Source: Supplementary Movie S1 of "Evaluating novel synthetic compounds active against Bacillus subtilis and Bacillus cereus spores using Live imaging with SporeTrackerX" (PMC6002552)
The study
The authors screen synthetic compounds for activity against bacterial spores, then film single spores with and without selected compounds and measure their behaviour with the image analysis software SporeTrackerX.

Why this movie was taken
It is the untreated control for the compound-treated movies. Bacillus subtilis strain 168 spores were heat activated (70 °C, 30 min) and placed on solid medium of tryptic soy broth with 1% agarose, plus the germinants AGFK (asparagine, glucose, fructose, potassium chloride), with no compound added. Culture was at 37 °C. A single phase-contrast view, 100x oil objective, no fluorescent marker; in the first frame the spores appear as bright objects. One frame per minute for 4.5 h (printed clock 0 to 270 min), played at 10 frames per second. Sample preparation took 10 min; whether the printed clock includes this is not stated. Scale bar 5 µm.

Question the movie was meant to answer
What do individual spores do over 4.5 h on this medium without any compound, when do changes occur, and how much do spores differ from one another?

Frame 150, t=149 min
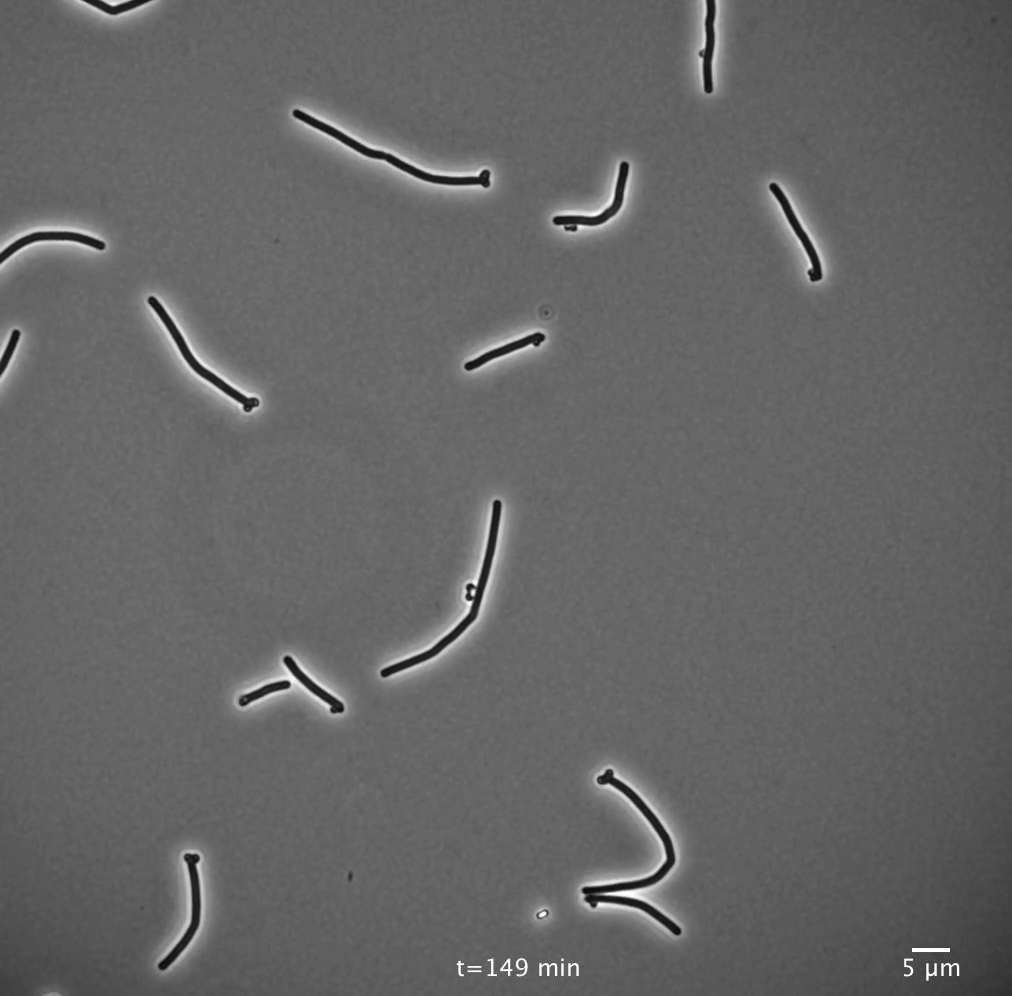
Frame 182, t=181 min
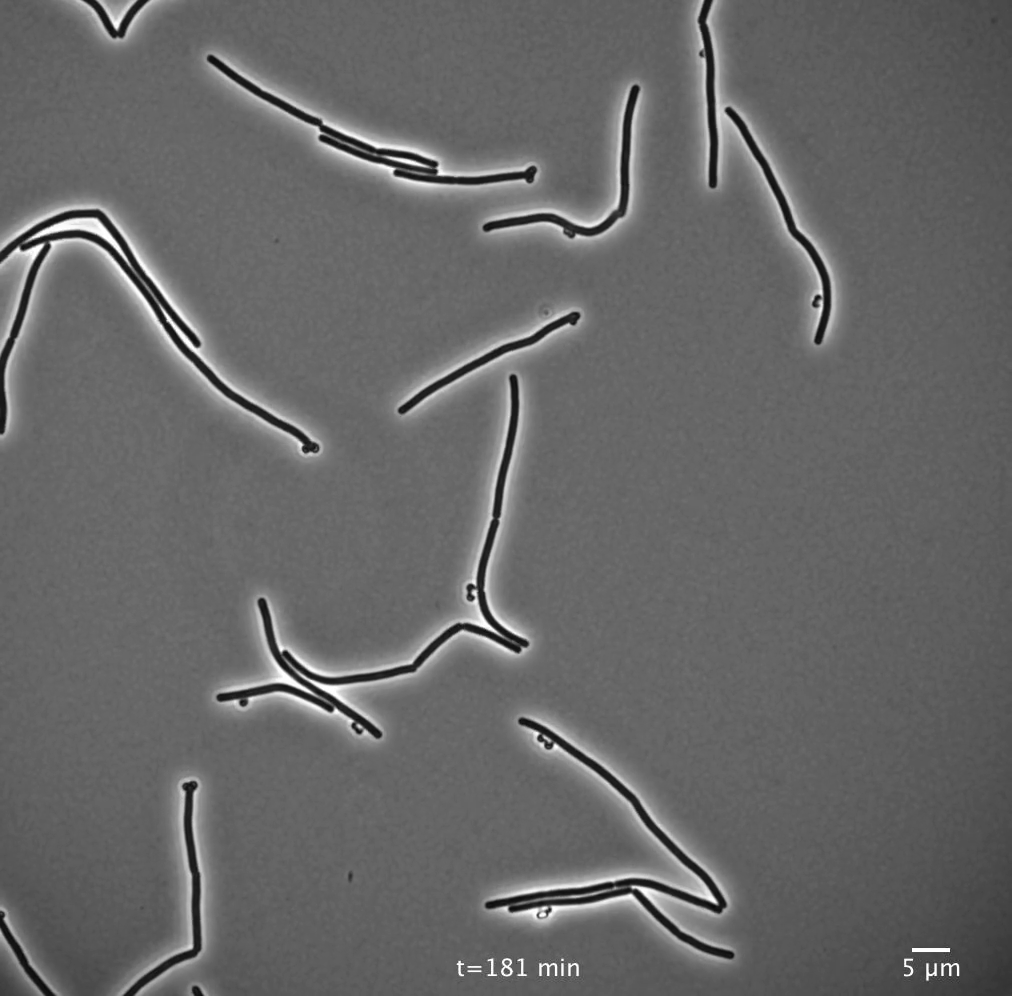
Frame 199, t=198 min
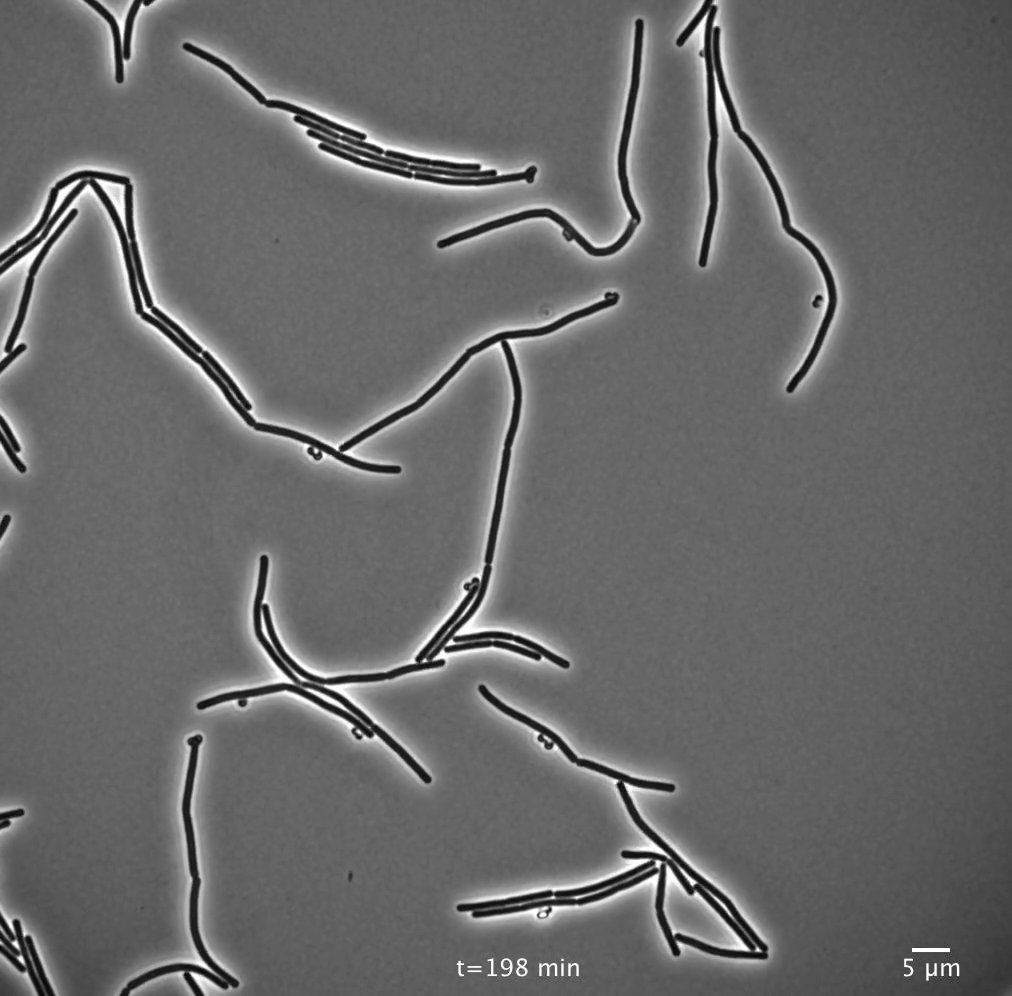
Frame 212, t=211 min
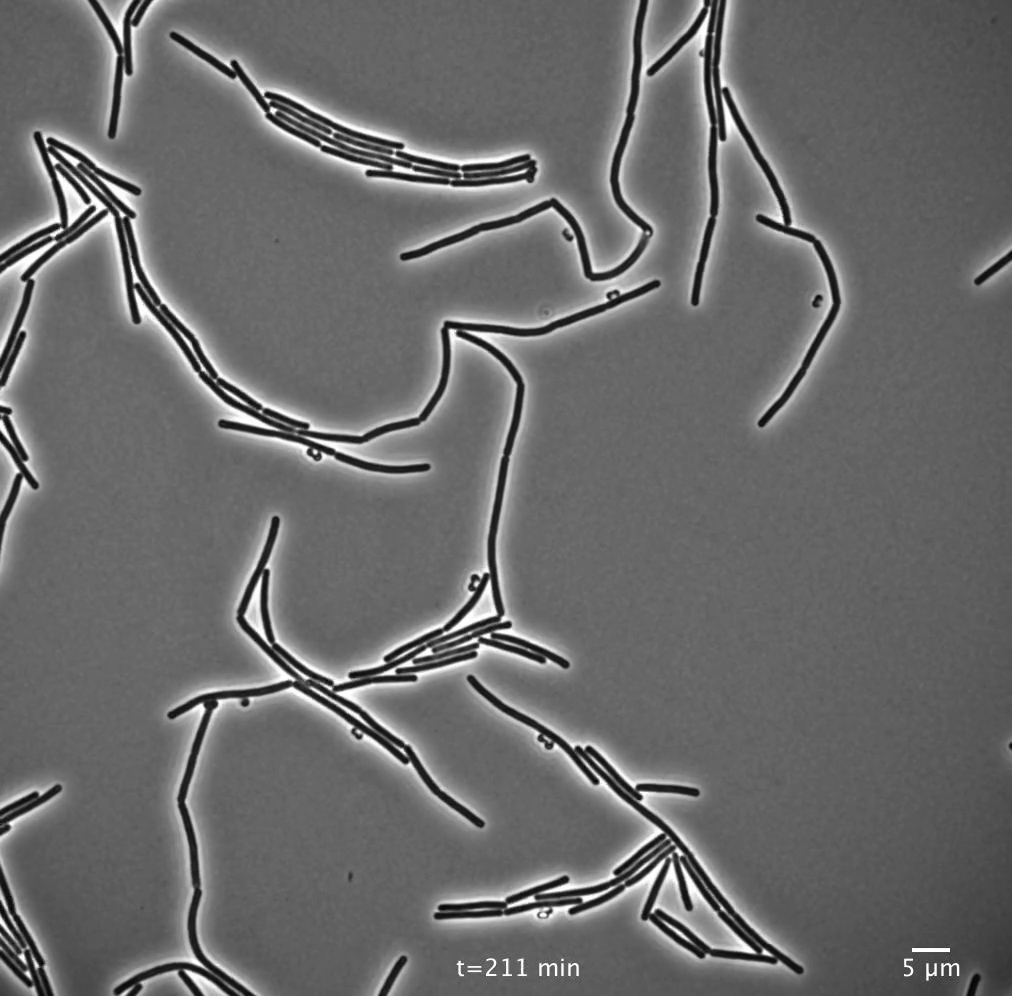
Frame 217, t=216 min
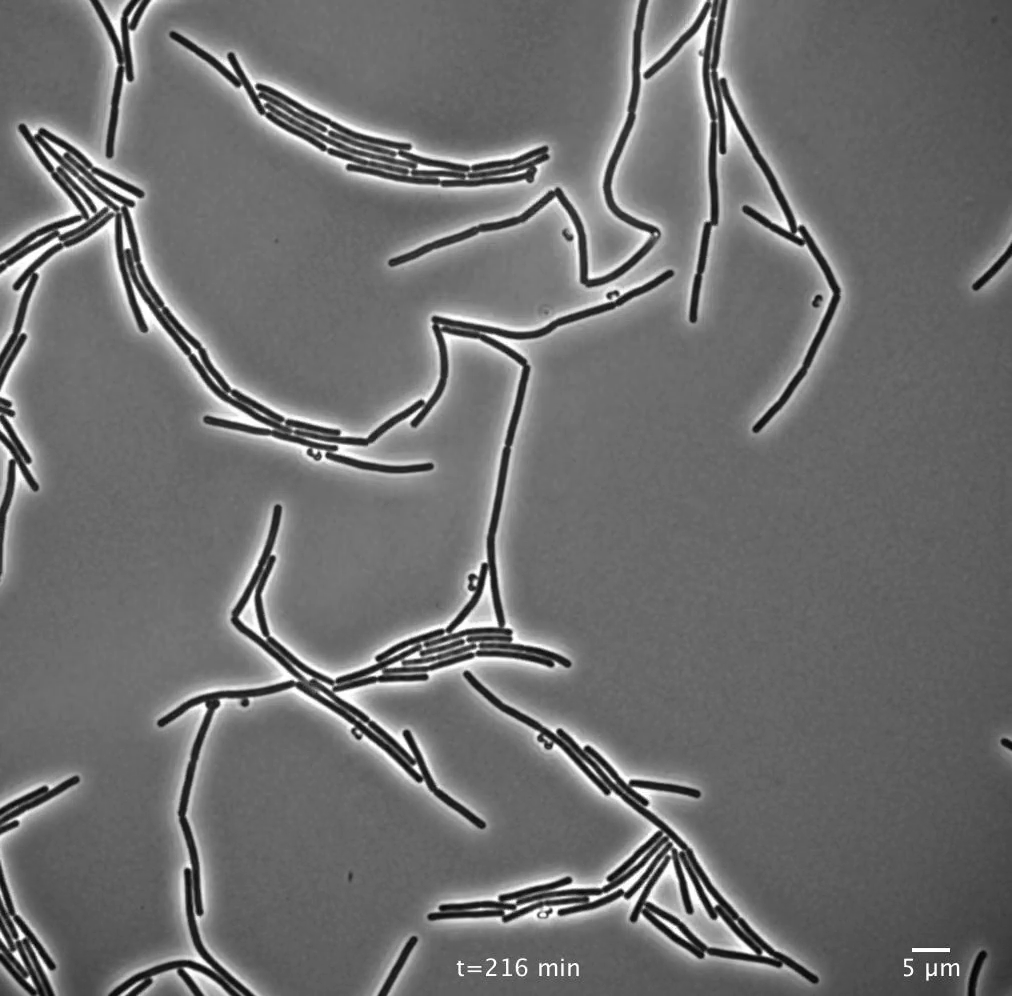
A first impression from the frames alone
The chain's end-to-end extension slows sharply once its first joint breaks, and growth goes into layers. Seen: the span rises steeply while the chain is intact (roughly 26 µm at 149 min to the low 40s by 169 min, estimated from the sheets). After the first joint parts at about 166 min it grows only to about 50 µm by 216 min, while the stack reaches several cells wide. The coat-bound end hardly moves. Inference: septum release acts as a mechanical switch from pushing the tips outward to sliding sideways, so separation timing sets the outline of the colony.

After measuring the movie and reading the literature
Bacterial chain ends slow when a joint fails
In one growing chain of Bacillus subtilis cells the ends moved apart at almost 1 micrometre per minute until a joint slipped sideways, after which they separated about five times more slowly while the cells kept growing and piled up side by side.

Several tests the claim needs could not be run: no untreated repeat movie, no separation mutants, no force or adhesion measurement. The treated movies (3 opened) showed 0 layering chains as far as viewed. What follows is one movie.

Outgrowing Bacillus subtilis cells stay joined in chains, so growth pushes the ends outward. In the upper long chain this changes within a minute. The span grew at 0.96 µm/min, then 0.20, with the corner at 165.5 min; overlapping ends first appear at t=166. Summed centreline length kept growing at 0.027/min. Masked area grew about 30% more slowly after the slip, probably because packed cells are thinned by halo, but even that could not produce a five-fold drop. Growth was redirected into layers.

Two parts of the reader's account need correcting. The coat-bound end is not immobile: it was carried about 9 µm and stopped only at the slip. And the joint showed a cleft for 15-18 min before slipping, with no loss of extension (one joint). Visible cleavage is not the switch by itself; mechanical failure of the joint fits better.

Across four chains, tip speed fell to 0.02-0.46 of its earlier value at five of six joint failures: three of four slips and two of two folds. In 35 overlapping intact windows the ratio was never below 0.75. Evidence against a general rule: one slip barely slowed its tip (0.90); one event was timed from the tip itself, its fold is gradual, and it slowed before any layering; two chains touch each other; the top-right tip slowed and recovered at t≈194-204 with no event scored, and two late speed changes are unexplained. Failure times and control windows were picked by eye. The first event in the upper chain is the clean one, and only there was growth measured.

That separation timing sets the colony's outline is untested. Published work cuts both ways: in B. subtilis lacking LtaS, lost chain breakage goes with shorter reach.

The source paper, read as keyword passages with Figure 8 and the supplement searched, does not report this; Figures 3-7 were not opened. The nearest opened paper shows adhesion-driven buckling and repositioning of E. coli daughters after septation; sliding on agar and friction stress in B. subtilis chains are also known. What remains new is a minute-scale measurement of the step in one long chain: a clean example of an expected mechanism, of modest interest.

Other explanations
1. Growth itself slowed: centreline rate unchanged (0.0275, 0.0272/min) and neighbours sped on; the area measure disagrees in part (about -30%) but is too small for a five-fold drop; 3% as the main cause. Growth was not measured in the other 3 chains.
2. Geometry artefact of a straight-line span: both real tip positions slow in the same minute and the chain straightens at the slip; 3%.
3. Tips blocked by neighbours: main chain's left tip is in open agar and nothing touches the chain until about frame 220, about 5%; for the top-right and right chains contact is a real confounder, about 30%.
4. Drift, focus, splice: other tips do not jump at 165.5; 1%. A direct drift measurement failed.
5. Septum cleavage timing alone: probably a precondition, but at the one joint examined a cleft preceded the slip by 15-18 min.
6. Stronger grip at old poles or the coat end (as in PMC5856753): compatible, might explain the full stop of the coat end; untested.

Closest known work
Nearest: PMC5856753 (opened, passages): E. coli and P. aeruginosa; old-pole adhesion makes daughters elongate toward each other, buckle and rapidly reposition after septation. Same kind of mechanism; differs in species, two-cell scale, no tip-speed step in a long chain.
PMC2818839 (opened): E. coli daughters slide side by side on agar, depending on grip to the substrate; no span kinetics.
PMC6533293 (opened): chaining B. subtilis; friction builds compressive stress towards the chain centre and buckles it; chain breakage was deliberately suppressed.
PMC5660684 (opened): B. subtilis chains break into Y arms whose reach sets colony size, tip cells drive arm extension; in ltaS, loss of timed breakage shrinks reach, opposite in sign to a simple 'breaking limits reach'. Mamou 2016 known only through its citation there. PMC4403855 seen in search only.
Left as new: the minute-scale step in tip speed at a joint slip in a long B. subtilis chain with total length measured alongside (1 chain).

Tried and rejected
First segmentation failed at its seed point. Mask area not used as the growth measure because it appears to under-read packed cells; its contrary value is reported. Drift from a speck unusable. Whole-record fits to tip path gave corners off the visible failures where a tip had more than one step (main left tip 171.5, right chain 215.5, top-right 212.5), so 8-min windows around failures were used; failure times were picked by eye, not blind, and the 218.5 event came from the tip fit. Control windows were also chosen by eye and overlap. Bottom-left and centre chains were not scored because they touched neighbours, nor was the top-right slowing at t≈194-199. The earlier wording that steps are larger nearer the tip is withdrawn: distances were not measured.

